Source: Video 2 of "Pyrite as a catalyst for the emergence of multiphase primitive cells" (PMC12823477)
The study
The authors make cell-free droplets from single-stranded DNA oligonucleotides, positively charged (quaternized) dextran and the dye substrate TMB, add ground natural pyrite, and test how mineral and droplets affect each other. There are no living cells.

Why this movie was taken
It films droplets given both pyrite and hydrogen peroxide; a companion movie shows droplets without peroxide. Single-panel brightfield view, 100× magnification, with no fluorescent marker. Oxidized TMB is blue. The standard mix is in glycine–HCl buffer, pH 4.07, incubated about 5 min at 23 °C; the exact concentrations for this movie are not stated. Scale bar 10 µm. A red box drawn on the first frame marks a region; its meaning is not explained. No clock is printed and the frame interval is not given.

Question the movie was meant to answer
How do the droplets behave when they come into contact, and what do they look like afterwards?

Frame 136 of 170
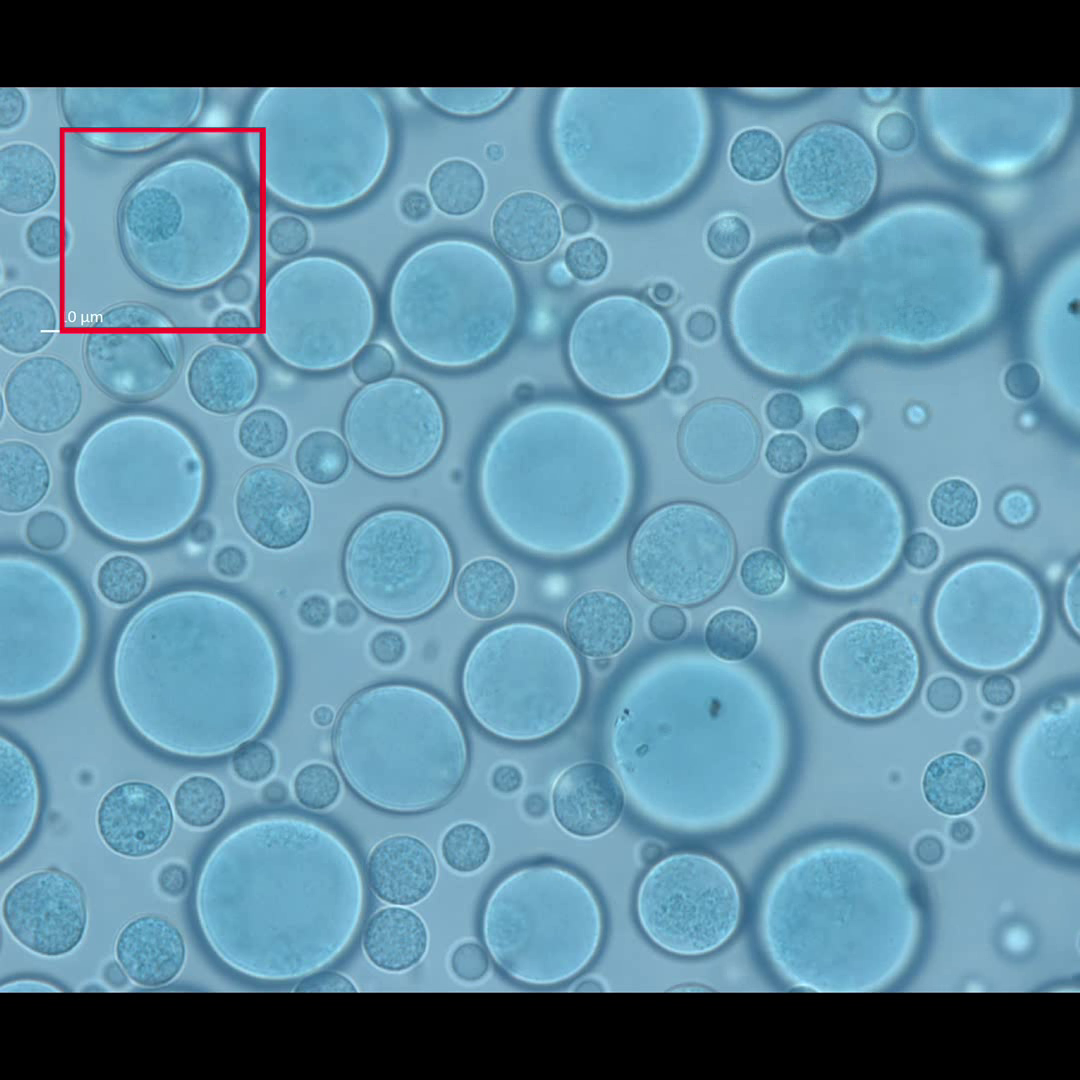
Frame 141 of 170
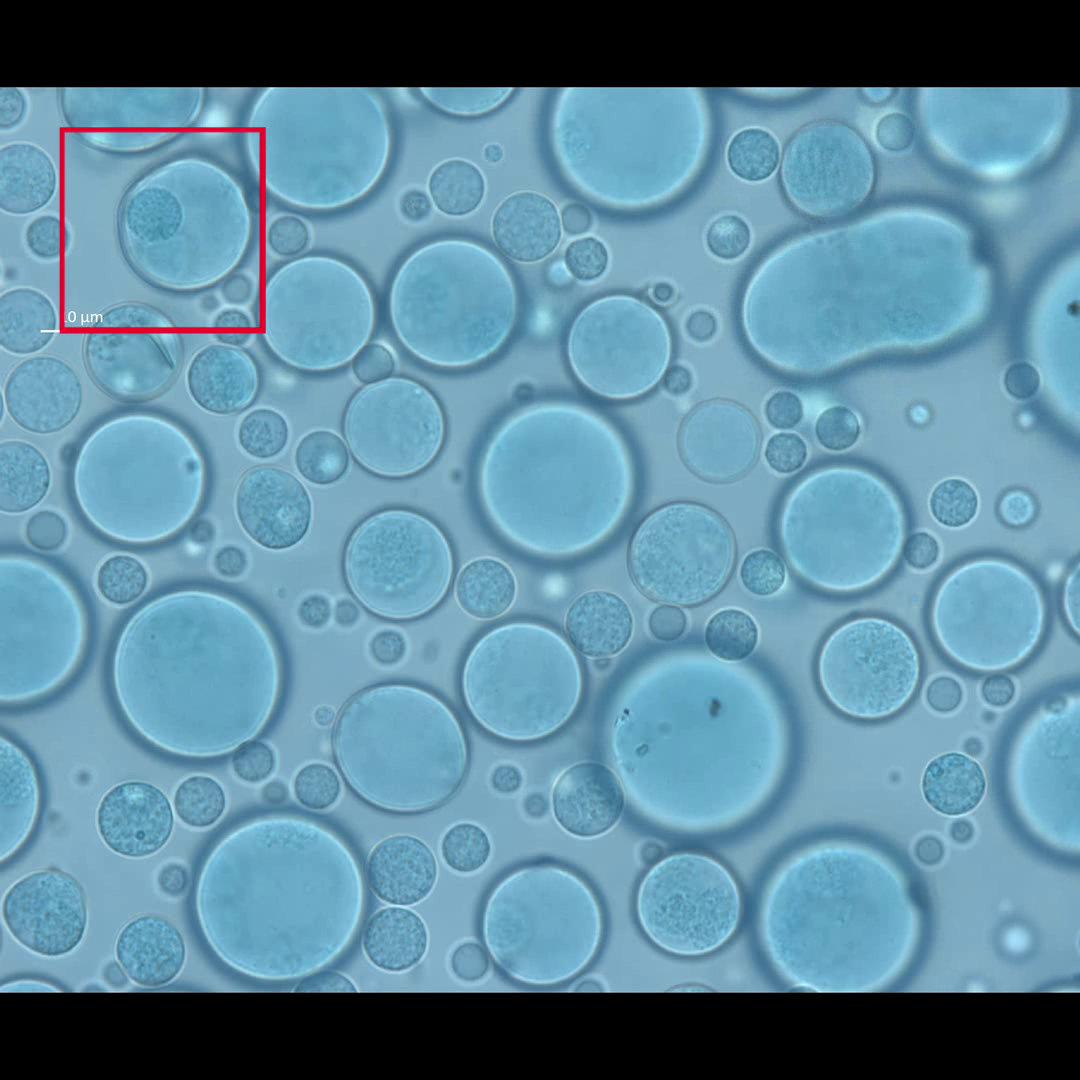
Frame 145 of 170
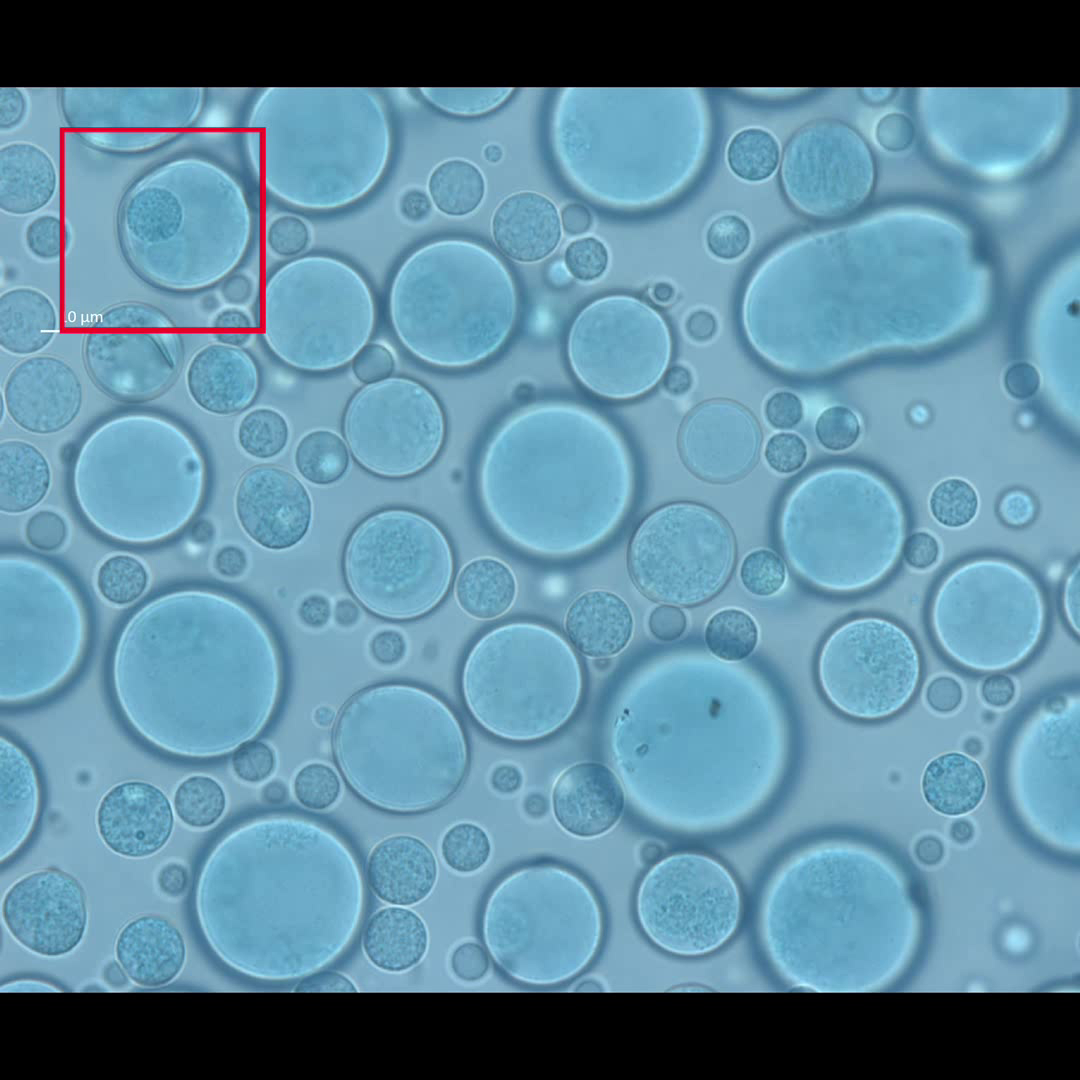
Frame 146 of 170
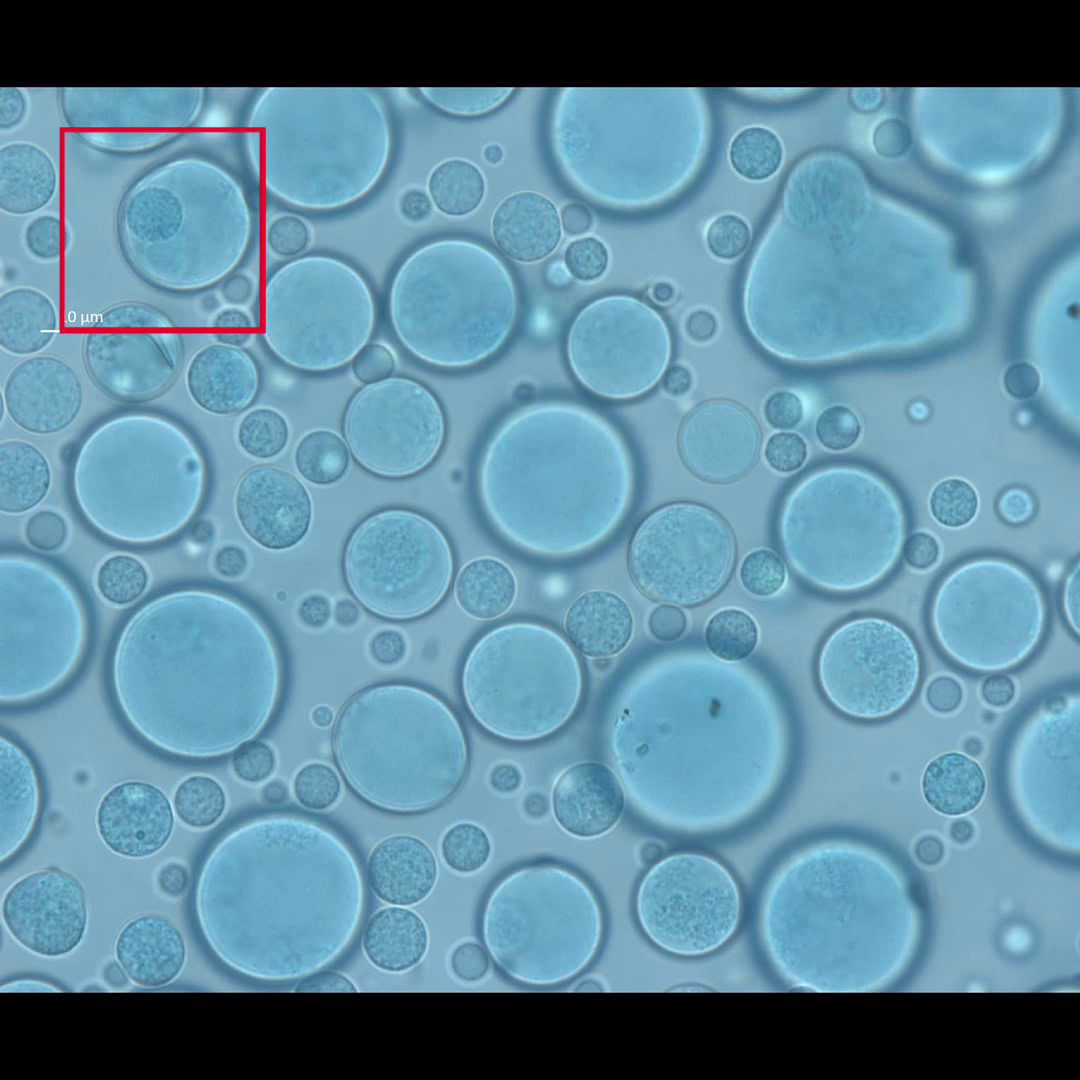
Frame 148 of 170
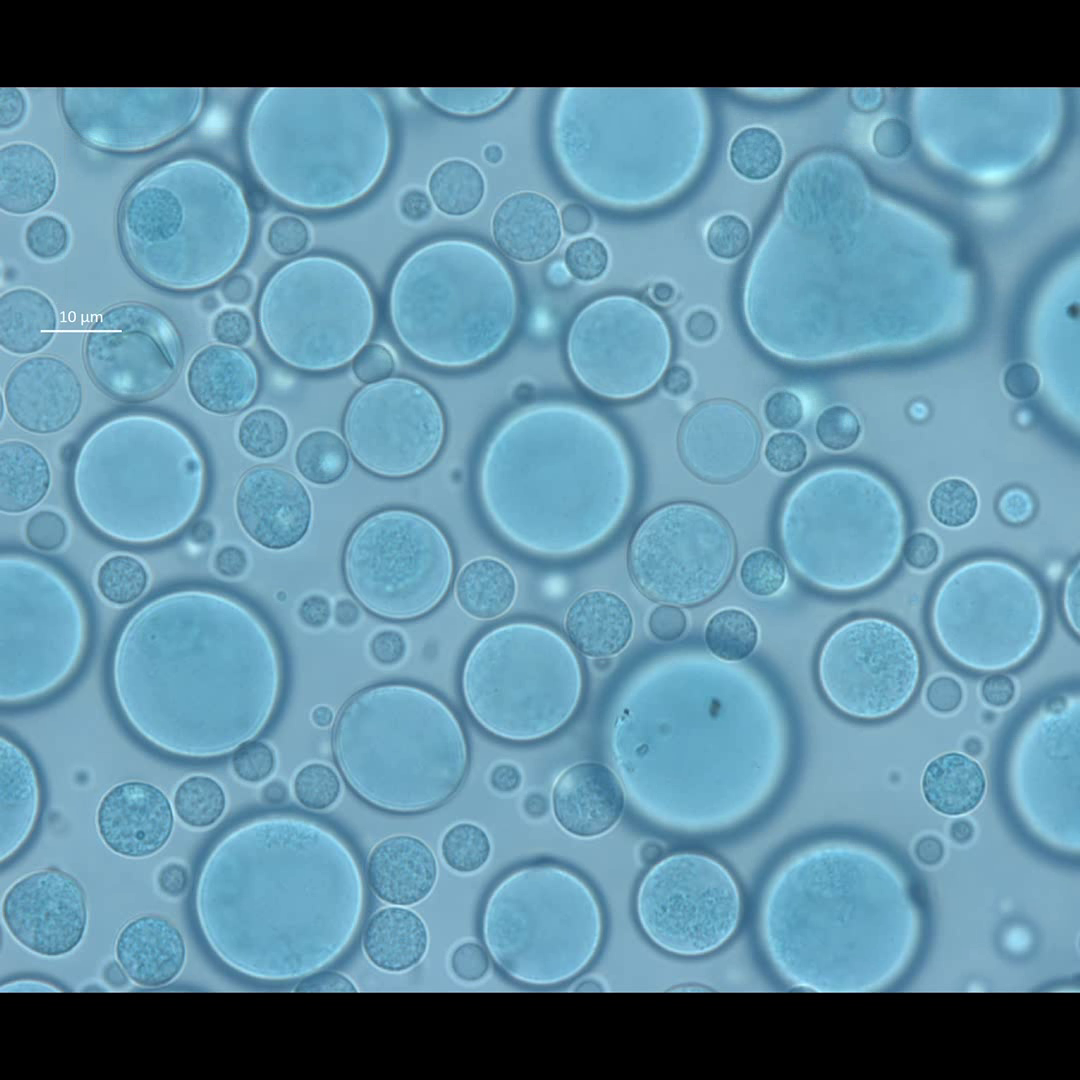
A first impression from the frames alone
One fusion is followed by a local cluster of further fusions. Two large droplets sit side by side for 135 frames and fuse at 136. The merged body apparently absorbs a small droplet by 141, fuses with a granular neighbour at 146 and probably takes in another small droplet by 161. A large pair close by joins at 166. Relaxing a peanut shape moves surfaces by micrometres and stirs buffer, so each fusion may thin the films of its neighbours. Surface advance is visible before the 141, 146 and 161 events; causation is inference. Two small partners also disappear far away at about frames 156 and 161, so a general rise in fusion rate is possible.

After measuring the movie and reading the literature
One droplet merger, then several close by
In one film, after two large cell-free droplets merged, the reshaping body moved 12 of 13 trackable nearby droplets and its advancing edge reached three droplets before they joined it, but whether that motion caused the later mergers was not tested.

Two limits come first. Counting all 11 fusions, space-time clustering is not significant (p 0.06-0.33). None of three earlier fusions in the film was followed by another nearby. Cause could not be tested: that needs triggered fusions or many fields.

The film shows crowded, nearly still droplets. Its 170 frames contain 34 different pictures, one every five frames, so the reported times are consecutive recorded states.

The reported sequence is there. Two large droplets, still since the start, merge at 136. A small droplet in their notch is gone at 141, the granular neighbour has joined at 146, and a left satellite is gone at 161. A satellite beside the top-right droplet also vanishes by 161 and the top-edge pair has joined by 166. By my census there were three fusions in the first 26 transitions and eight in the last seven.

What gives the idea substance is motion. At 136, 12 of 13 trackable droplets within 240 px moved by 0.5-15 px; the exception moved 0.14 px. None of six far droplets moved more than 0.1 px. The merged body's edge reaches all three of its later partners before they disappear. The large top-right droplet, previously stationary, is drawn 3.5 µm left and over its satellite. A liquid body pulled round by interfacial tension should behave this way.

Other measurements go against a broad claim. The top-left droplet did not move in five transitions of nearby reshaping and first moved at 161, perhaps as its own fusion began outside the picture. Two of the seven later fusions are far away. Eleven of 15 seeded near droplets did not fuse, including one that overlapped a parent droplet in projection. The nominally significant test (p 0.016-0.046) leaves out those two far events. Depth and film thickness are not visible, so satellites may be hidden rather than fused.

The claim kept is narrow: three of seven later fusions, in one chain, were probably brought about by the advancing merged surface. In the peroxide-free film one droplet takes in two of three satellites in consecutive states, which neither supports nor refutes cause.

The paper asks whether the product is uniform or multiphase; Figure 3C crops another event from this film, and no clustering was found in the text read. The mechanism is named in fluid physics: 'coalescence-induced coalescence' is a title cited in PMC6152101. This is one probable example in a new material, of modest interest.

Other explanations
1. General late rise in fusion rate (chemistry, settling, disturbance): about 25% as main cause, likely as a contributor. For: 2 of 7 later events are far away, and the top pair did not move before 161. Against: 0 of 6 far droplets move at 136 and no drift is detected.
2. Chance clustering picked after the fact: about 15%. For: the all-event test is not significant and 0 of 3 earlier fusions had followers. Against: measured neighbour motion and edge advance.
3. Geometry only, a larger body having more neighbours to touch: overlaps with the preferred reading; alone it does not predict the motion.
4. Repeated or spliced frames: rejected for the events, which persist; repeats do make timing look stepped.
5. Small droplets hidden above or below large ones, not fused: about 25% for the two satellites at 161; not for 136, 146 or 166.
6. The top pair joined for its own reasons, perhaps starting beyond the picture edge by 161: favoured for that event.

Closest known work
Nearest opened: PMC6152101 (by keyword), on coalescence events in a phase-separating fluid. Its reference list includes Martula et al. 2000, 'Coalescence-induced coalescence of inviscid droplets in a viscous fluid', and Tanaka 1997, 'New mechanisms of droplet coarsening in phase-separating fluid mixtures'. These two were not opened; the first title names the mechanism. Left as new: one example in peroxide-treated DNA/dextran coacervates that includes a granular partner.
PMC13659792 (by keyword): merging cascades in droplet swarms started by fusion; same outcome, but through changed chemistry and motility at an air-water interface.
PMC4291580 (by keyword): neighbours confine merging bubbles in a dense cluster; no induced fusion in passages read.
PMC7875975 (by keyword): Brownian and diffusive droplet coarsening; induced fusion not found in passages read.
PMC8155042 (by keyword): film perturbation raises coalescence frequency; no cascade found.
PMC8514506 (not opened, abstract opening): fusion dynamics of condensate droplets.
No coacervate paper on this was found in ten title-and-abstract searches, which is weak evidence of absence.

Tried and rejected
Global drift: phase correlation 0 to 0.05 px throughout. Red-box changes discounted. Clustering test reported both ways though it weakens with all events. Tracks with correlation below 0.6 left out. Timing from Figure 3C tried by eye: the 0.25 s panel resembles frames 81-91, too loose to fix the interval. The top pair was tested for approach and showed none through 156.

